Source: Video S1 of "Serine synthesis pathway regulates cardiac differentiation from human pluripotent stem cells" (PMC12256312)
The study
The authors differentiate human induced pluripotent stem cells (probably line 253G4) towards cardiomyocytes in a monolayer, using CHIR99021 and BMP4 on Day 0 and IWR-1 on Day 3. They test what happens when PHGDH, an enzyme of the serine synthesis pathway, is inhibited with NCT-503 from Day 1 to Day 3.

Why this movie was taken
To show the living culture on Day 9 in the control condition (DMSO vehicle instead of NCT-503), for comparison with the treated culture. It is a single greyscale transmitted-light view with no fluorescent marker. About 90 frames; frame interval, total duration, magnification and scale are not given.

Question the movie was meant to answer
What do the cells look like at Day 9, and is there any movement in the culture; if so, where and with what pattern in time?

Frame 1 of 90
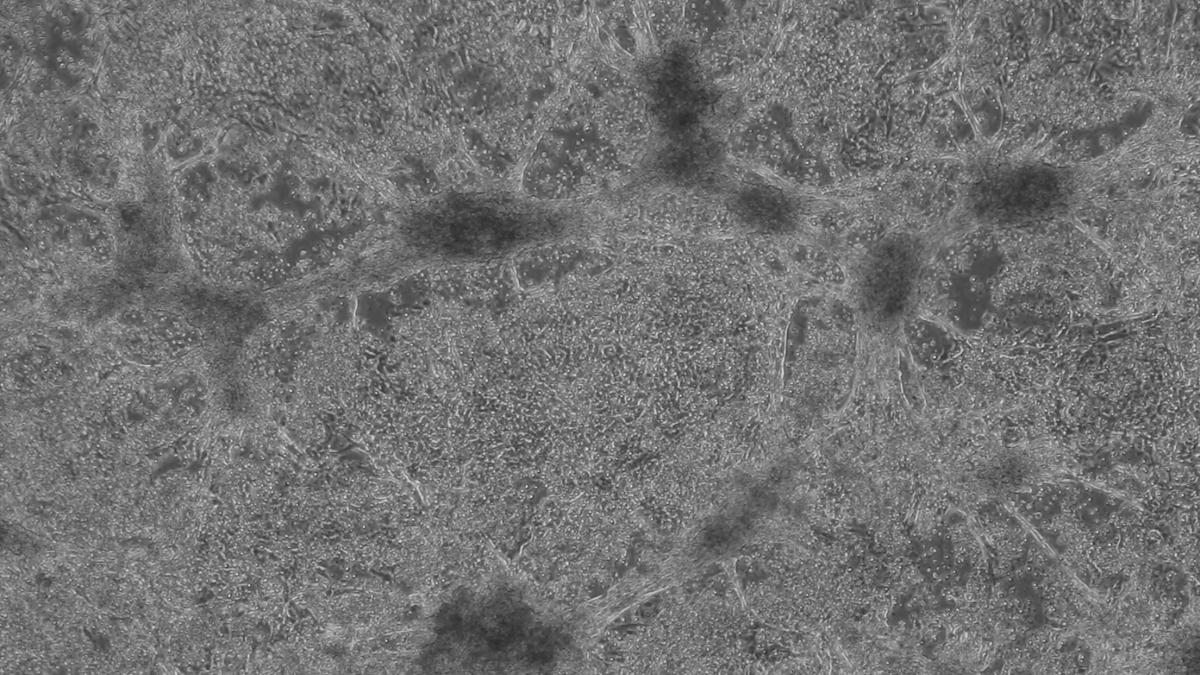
By Day 9 this hiPSC culture has reorganised from a flat sheet into a relief of thick and thin tissue. Cells have piled into several opaque, multilayered clumps, which block transmitted light, and aligned strands join many of them into a network. Between them lies a dense, granular carpet of small cells, broken by gaps where small round bodies, probably dead or loosely attached cells, are scattered. The smooth, taut edges of the strands around these gaps suggest that the tissue is under tension and has pulled itself together, though uneven growth or cell loss could also build such ridges.

In this type of protocol, CHIR99021 activates Wnt signalling and, with BMP4, drives cells to mesoderm; IWR-1 then blocks Wnt to favour cardiac fate. Beating usually begins at around this stage: pacemaker-like cells depolarise, gap junctions pass the action potential on, and calcium entry, amplified by release from internal stores, drives sarcomere shortening. The study asks whether inhibiting PHGDH, and so serine synthesis, from Day 1 to Day 3 alters this path; this culture is probably the vehicle control.

Without a marker, shape cannot identify cardiomyocytes, and one frame cannot show beating. Rhythmic, coordinated displacement of clumps and strands would be the functional evidence.

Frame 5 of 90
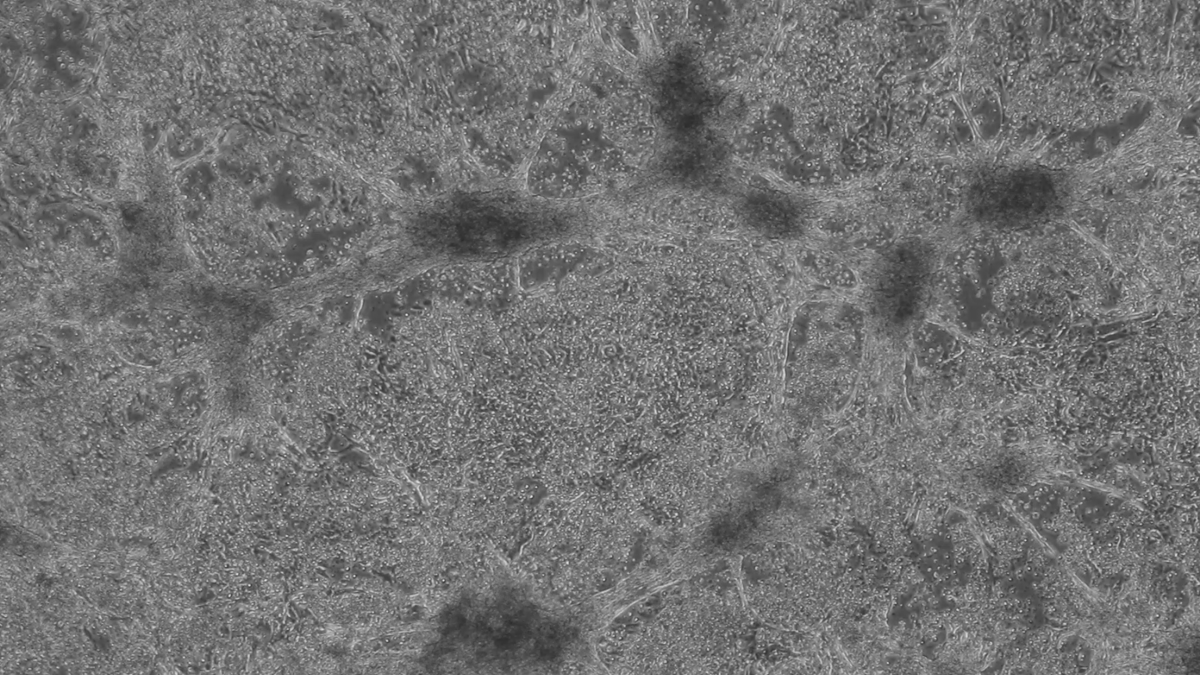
Part of the tissue is now shortening, most clearly at the branching end of the network. There, two neighbouring clumps draw toward each other, and the strand region between them becomes shorter. The clump with the long, fanning strands moves furthest, stretching the tissue behind it toward the next small clump. The other clumps follow by smaller amounts, mostly in that same direction, while much of the granular carpet stays in place. Opposing movements over a nearly still carpet rule out simple stage drift.

The displacement builds over several frames without a clear return, so this is probably the contracting phase of a beat, in which calcium binding to troponin lets myosin pull on actin in the sarcomeres. Neighbours could move because they contract themselves or because the strands drag them passively. Relaxation from an earlier pull cannot be excluded, nor, with the frame interval unknown, can slow non-muscle contraction. Return and repetition would establish beating; one stroke does not.

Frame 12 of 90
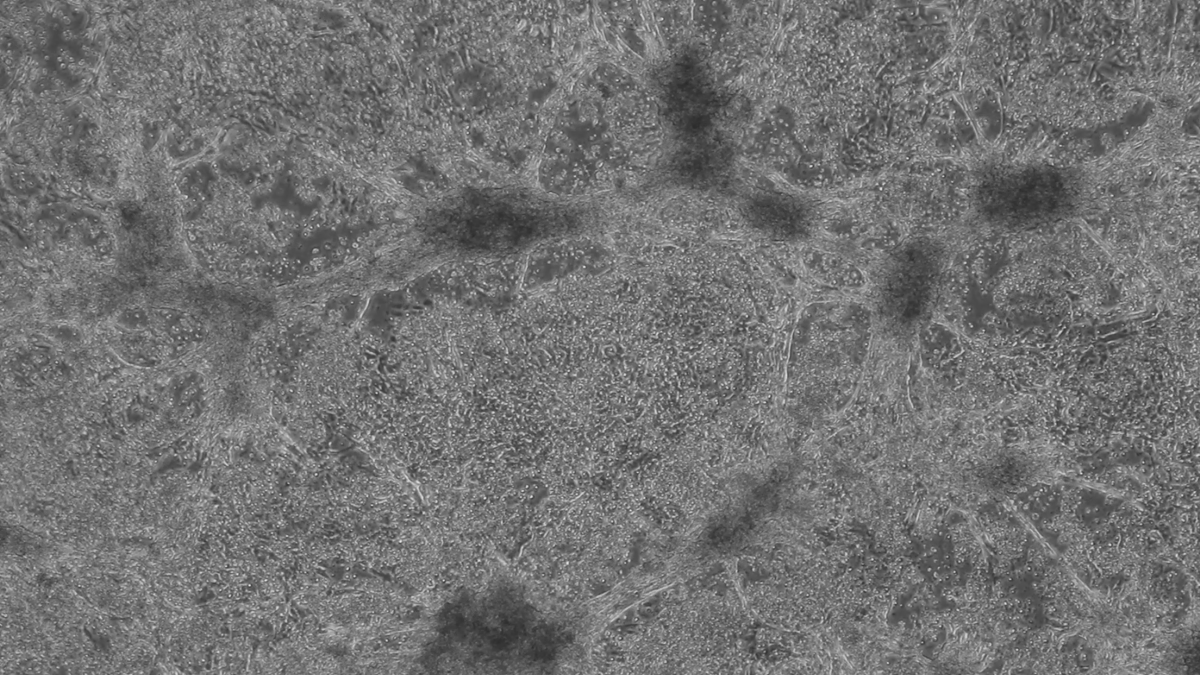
The branching end stops shortening. The outer clump, which had been approaching the clump with fanning strands, turns and moves outward, and the fanning clump moves with it at a nearly unchanged distance. Shortening there has stalled or begun to relax, so my single contracting phase was too simple. On the separate lower strand, the clump slips back after frame 5, while the larger clump at that strand's other end is tugged toward it until about frame 7 and then recoils. This looks like a brief pull travelling down that strand.

The long, spindle-shaped clump drifts further toward the tall clump, slowing until it stops at about frame 12. A thin tether beneath it shows this well: its upper end travels with the clump while its foot stays fixed in the carpet, so it swings past upright and the gap beside it widens. The granular cells are probably passive anchorage.

The tissue between spindle and tall clump shortens by only about 2%, gradually, while the strand trailing toward the junction lengthens by about 4%. That fits passive traction from the branching end, with the junction strand giving way, better than a fresh contraction beside the tall clump, though a weak one is possible. The main network has not returned yet, so rhythmic beating remains unproven.

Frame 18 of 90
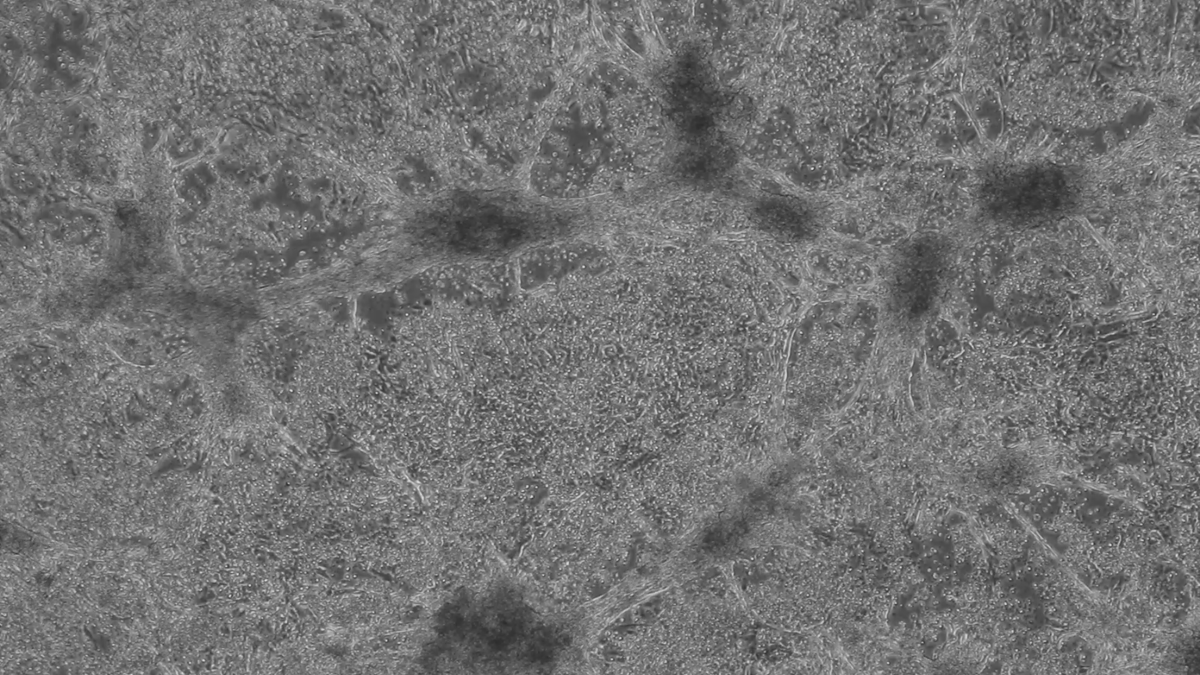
The junction at the far end of the strand begins to contract, from about frame 16. Tissue on the junction's outer side draws together and the whole junction moves away from the spindle-shaped clump, faster in each frame. Passive relaxation would not readily pull this tissue together with growing speed, so cells there are probably shortening actively, presumably by sarcomere contraction.

The spindle has meanwhile reversed. It turns at about frame 12 and moves back toward the junction, slowly at first, before the junction pulls, which suggests elastic recoil, and then faster as the junction draws away. The tissue toward the tall clump lengthens again, and the tether beneath the spindle returns to nearly upright while its foot stays put. This is the first clear return stroke of the main network, and it weakens the idea of slow, one-way tissue contraction. The strand between junction and spindle is still lengthening, so it has been stretched by the junction and has not yet shortened itself.

At the branching end, the small clump and the clump with fanning strands keep moving the opposite way. The network therefore does not move as one unit: several contractile regions may act out of phase, or one may drag others. A repeat is still needed to show rhythm.

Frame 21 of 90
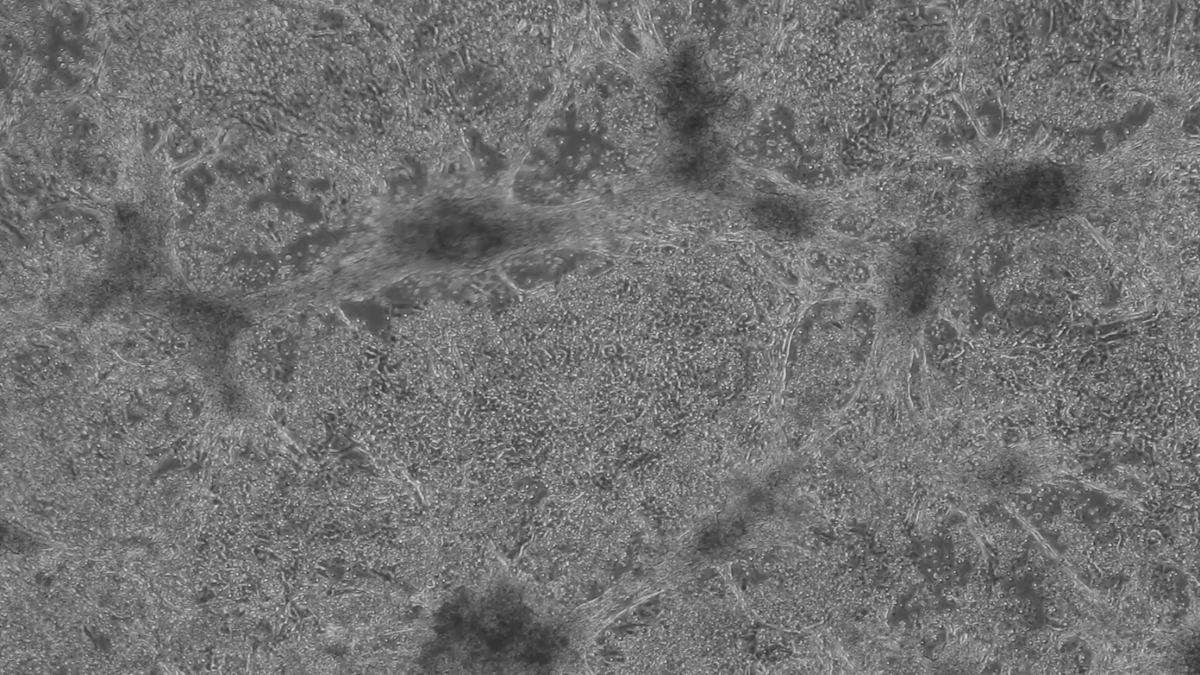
The contraction moves out of the junction into the strand beside it. The junction's outer side reaches its furthest point at frame 19 and its near end at frame 20, and both then start to ease back. The strand and the spindle-shaped clump, by contrast, keep accelerating toward the junction through frame 21. The strand, which the junction had just stretched, now shortens, beginning nearest the junction. The order suggests that cells along the strand are activated a few frames after those in the junction, rather than all together. The junction and its lower arm are still becoming denser, as expected if sarcomere shortening has thickened the tissue.

The two tethers beneath the strand and spindle show why recoil alone is unlikely: with their feet fixed in the carpet, they swing through upright and lean toward the junction, opposite to the earlier tilt.

The tall clump and its small neighbour follow by a smaller amount, and the branching-end clumps barely move. This fall-off with distance fits passive drag from the contracting strand, although weak local contraction is possible. The spindle has now been pulled in both directions, so at least two contractile regions take turns; a repeated cycle is still missing.

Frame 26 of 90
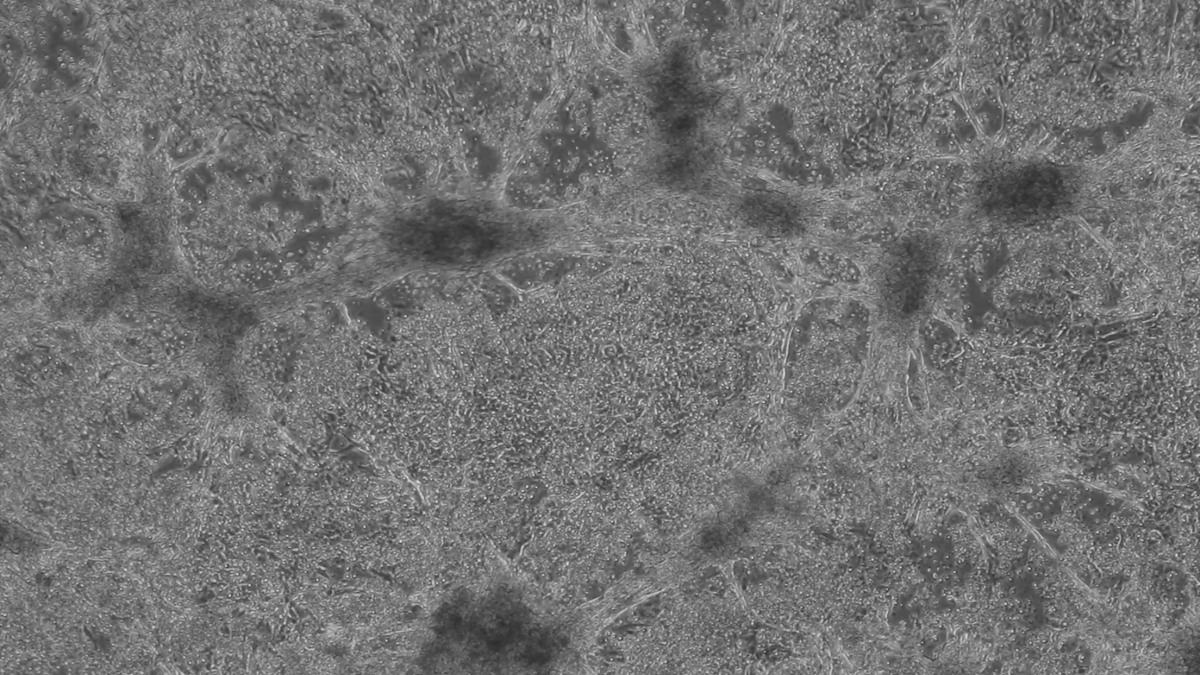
The contraction passes along the strand and reaches the tissue between the spindle-shaped and tall clumps. The spindle first moves further toward the junction, fastest at the start, and turns at frame 24, four frames after the junction's near end. It then returns with growing speed, and by frame 26 it moves about two-thirds as fast as on its way out. Its tethers record the same sequence, leaning furthest at the turn and then partly recovering while their feet stay fixed. The junction relaxes throughout, its near edge easing outward, as expected if calcium is being cleared and cross-bridges release.

The tall clump, its small neighbour and the clump with fanning strands come toward the spindle from the other side. The distance between spindle and tall clump is longest at frame 23 and about 6% shorter by frame 26, closing from both ends. Simple drag from the junction, my earlier explanation, cannot account for that. Local contraction there is therefore probable, although recoil of tissue stretched by the strand must add to it.

From junction to strand to this middle region, shortening now begins in neighbouring regions one after another. That favours activation spreading along the network, but a repeated cycle is still needed.

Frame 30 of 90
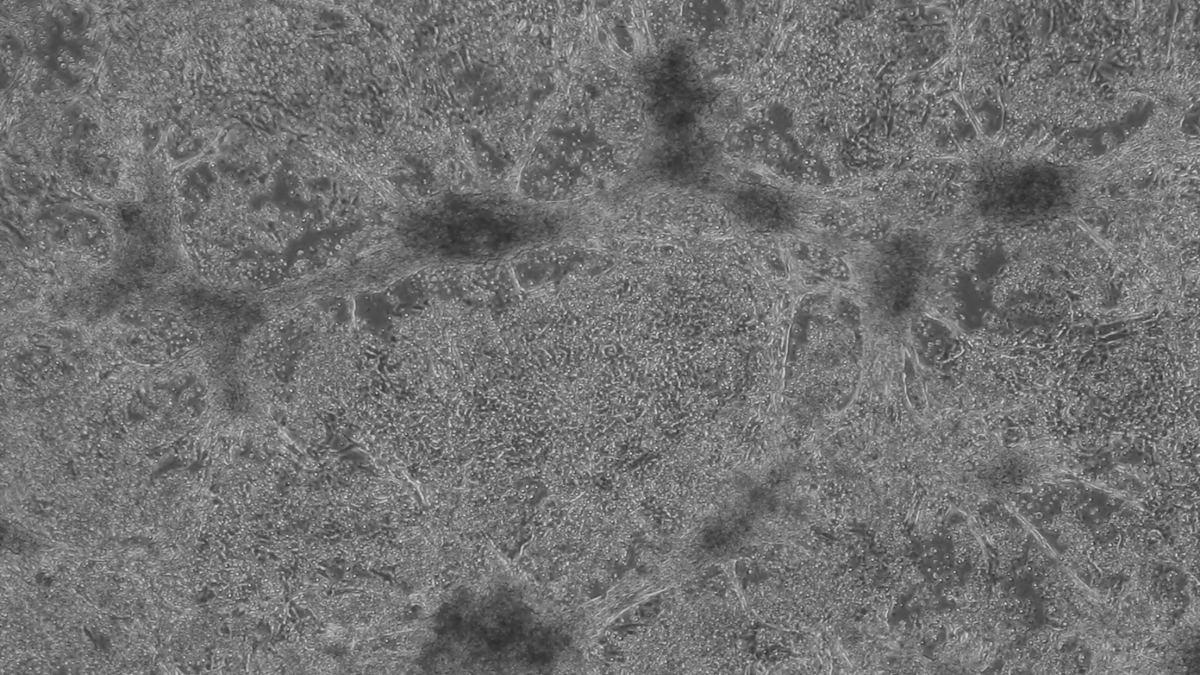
The contraction is leaving the tissue beside the tall clump and moving on toward its small neighbour. The spindle-shaped clump still moves toward the tall clump in every frame, but more slowly each time, so their convergence is fastest near frames 26 to 27 and then fades. The tall clump comes in to meet it until frame 28, then reverses and moves back toward the small neighbour, while its base becomes denser. The small neighbour slows almost to a stop by frame 30 as the clump with fanning strands keeps coming in from beyond it, with its largest steps at the end.

Tissue is therefore drawing together around the small neighbour, just after it did between spindle and tall clump. Convergence with compaction favours active shortening at each place, since recoil of the junction strand alone would not draw in the far side.

Recoil still contributes: the strand toward the junction lengthens, and the tethers swing back with their feet fixed, the longer one only just nearing upright. The fanning clump also separates from the outer clump, reversing its first stroke.

The spindle has now gone toward the tall clump, back, and toward it again. This supports oscillation, with the active region travelling from the junction toward the branching end; regular timing is still unproven.

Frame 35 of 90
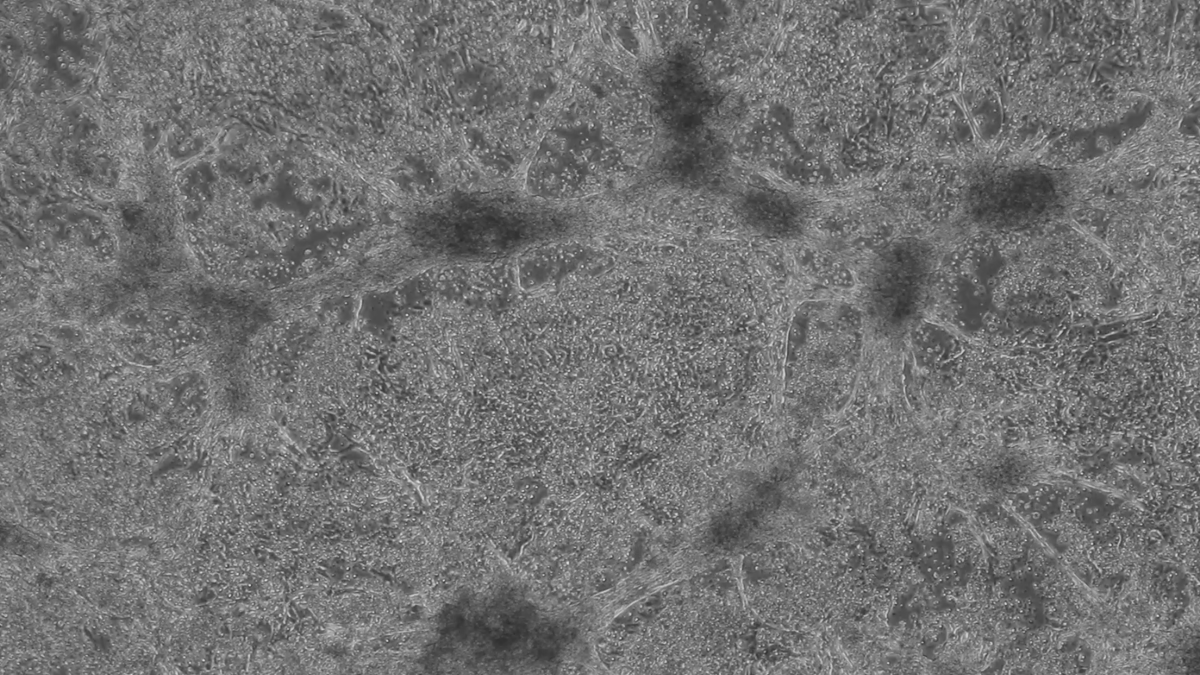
The contraction now reaches the branching end, repeating the stroke that opened the movie. Tissue between the small neighbour and the clump with fanning strands shortens first, until about frame 32. The fanning clump then reverses and moves toward the outer clump, which comes in to meet it, and the tissue between those two shortens by about 7%. The fanning clump grows denser and its side strand is drawn into a straight, taut line. Convergence plus compaction suggests sarcomere shortening, although part of the density change could be a focus shift as the tissue thickens.

At the same time the clump on the separate lower strand darkens and moves up toward the fanning clump, shortening the tissue between them too. It is not just carried in the same direction as the rest, so it probably contracts as well, and the two may be joined through the fanning strands.

The tall clump and small neighbour shift toward this end, with the spindle following at a nearly constant distance. Convergence around the tall clump has ended, so this is probably traction plus stretch of the relaxed junction strand.

Frame 32 closely matches frame 1, giving a cycle of about 31 frames. Within it, shortening has passed in order from junction to strand, tall clump, small neighbour and branching end: a contraction wave crossing the network, rather than two ends alternating.

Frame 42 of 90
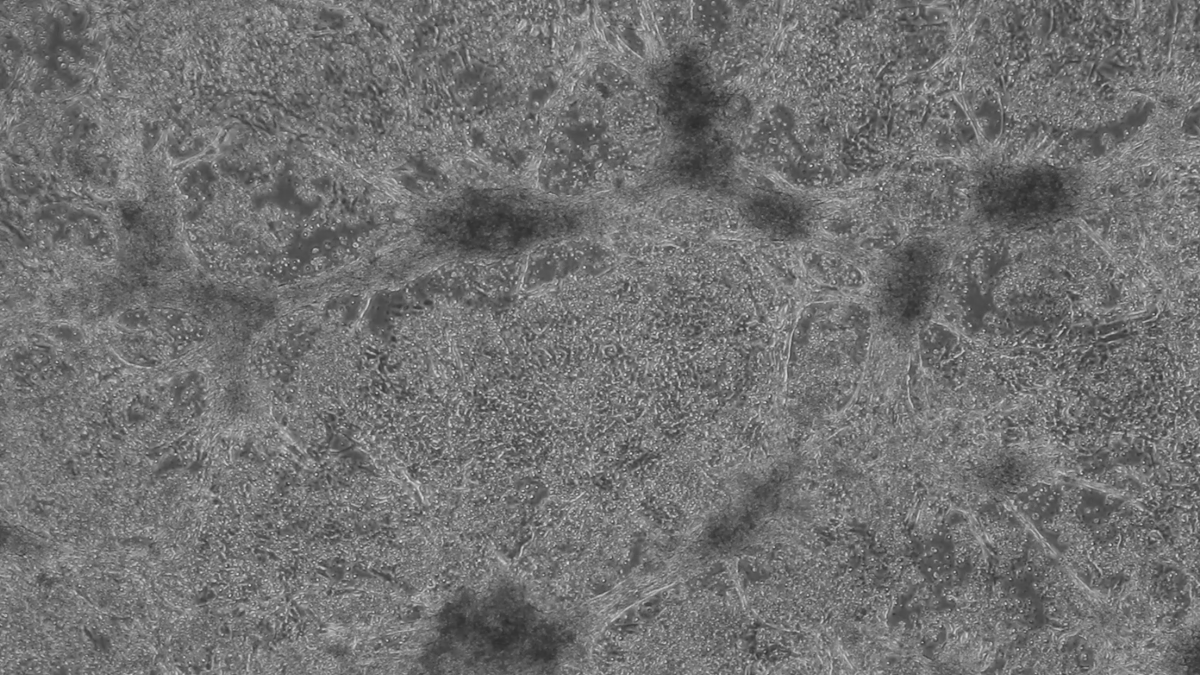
The wave leaves the visible network, which now relaxes as it did in frames 5 to 12, about 31 frames earlier. At the branching end, the outer clump stops approaching the clump with fanning strands and moves outward. The fanning clump follows, fastest at first and then slowing, so the space between them barely changes: convergence there has ended. On the lower strand, the clump slips back while the larger clump beyond it is pulled toward it, furthest at about frames 37 to 38, before recoiling. Shortening has therefore probably run on down that strand after the branching end contracted.

The spindle-shaped clump again drifts toward the tall clump, which itself moves less, so the tissue between them shortens by about 3% while the strand toward the junction lengthens. This is slow and gradual, unlike the sharp convergence at frames 24 to 28, so traction and elastic recoil explain it better than a second local contraction. The tethers beneath the spindle lean past upright with their feet fixed.

Little new shortening appears anywhere in view after about frame 38, a quiet phase in which calcium is presumably low and the muscle is being passively restretched. A recurring beat is now the best explanation. The junction has not yet begun its second stroke; that would test the timing.

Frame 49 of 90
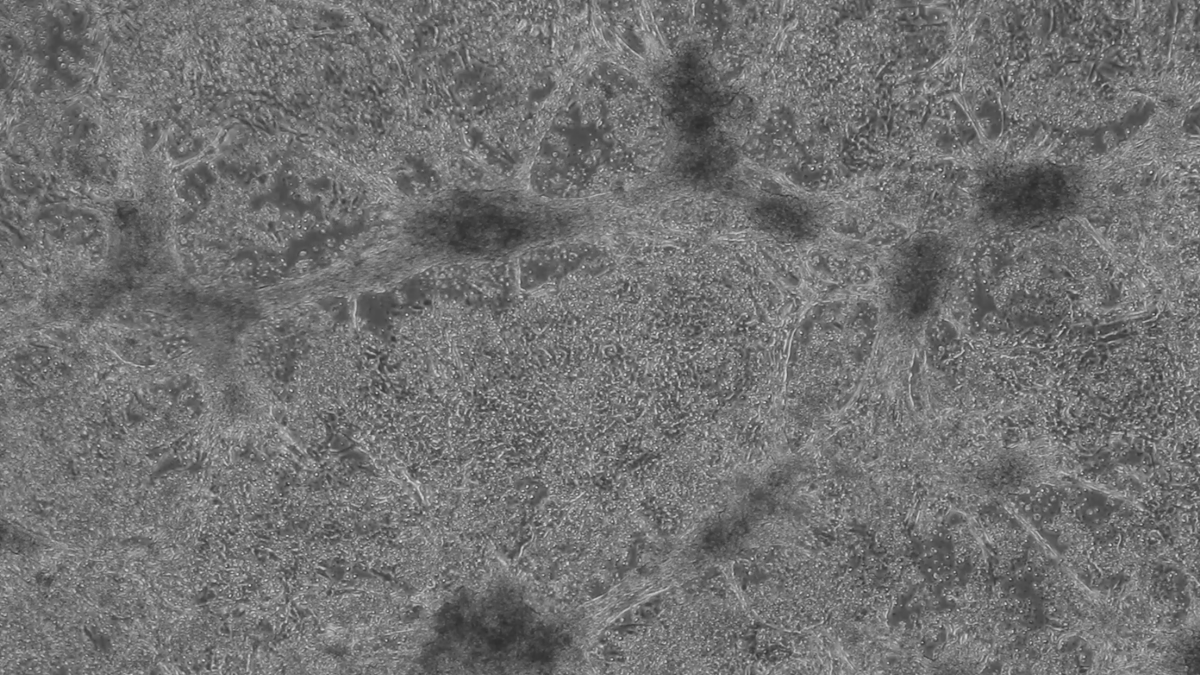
The junction begins its second stroke at about frame 47, 31 frames after the first, so the test set in my last note is passed and rhythmic beating is well supported. The spindle-shaped clump turns at about frame 43 and drifts back slowly while its tethers swing toward upright, as expected from elastic recoil. From frame 47 the junction moves away from it faster in each frame, and tissue on the junction's outer side draws together, again suggesting active shortening, presumably by sarcomeres after calcium entry. The strand between junction and spindle still lengthens, so it is being stretched before its own turn.

The tissue between spindle and tall clump lengthens, while the small neighbour and the clump with fanning strands move the other way, as they did around frame 18.

The stroke starts at the same place in the cycle, after a quiet phase. Each wave has so far entered the view at the junction and left it at the branching end and lower strand. A pacemaker beyond the junction could send them, or the wave could return by a path outside the view. One travelling rhythm explains a preserved delay more simply than independent pacemakers, but two cycles cannot exclude the latter.

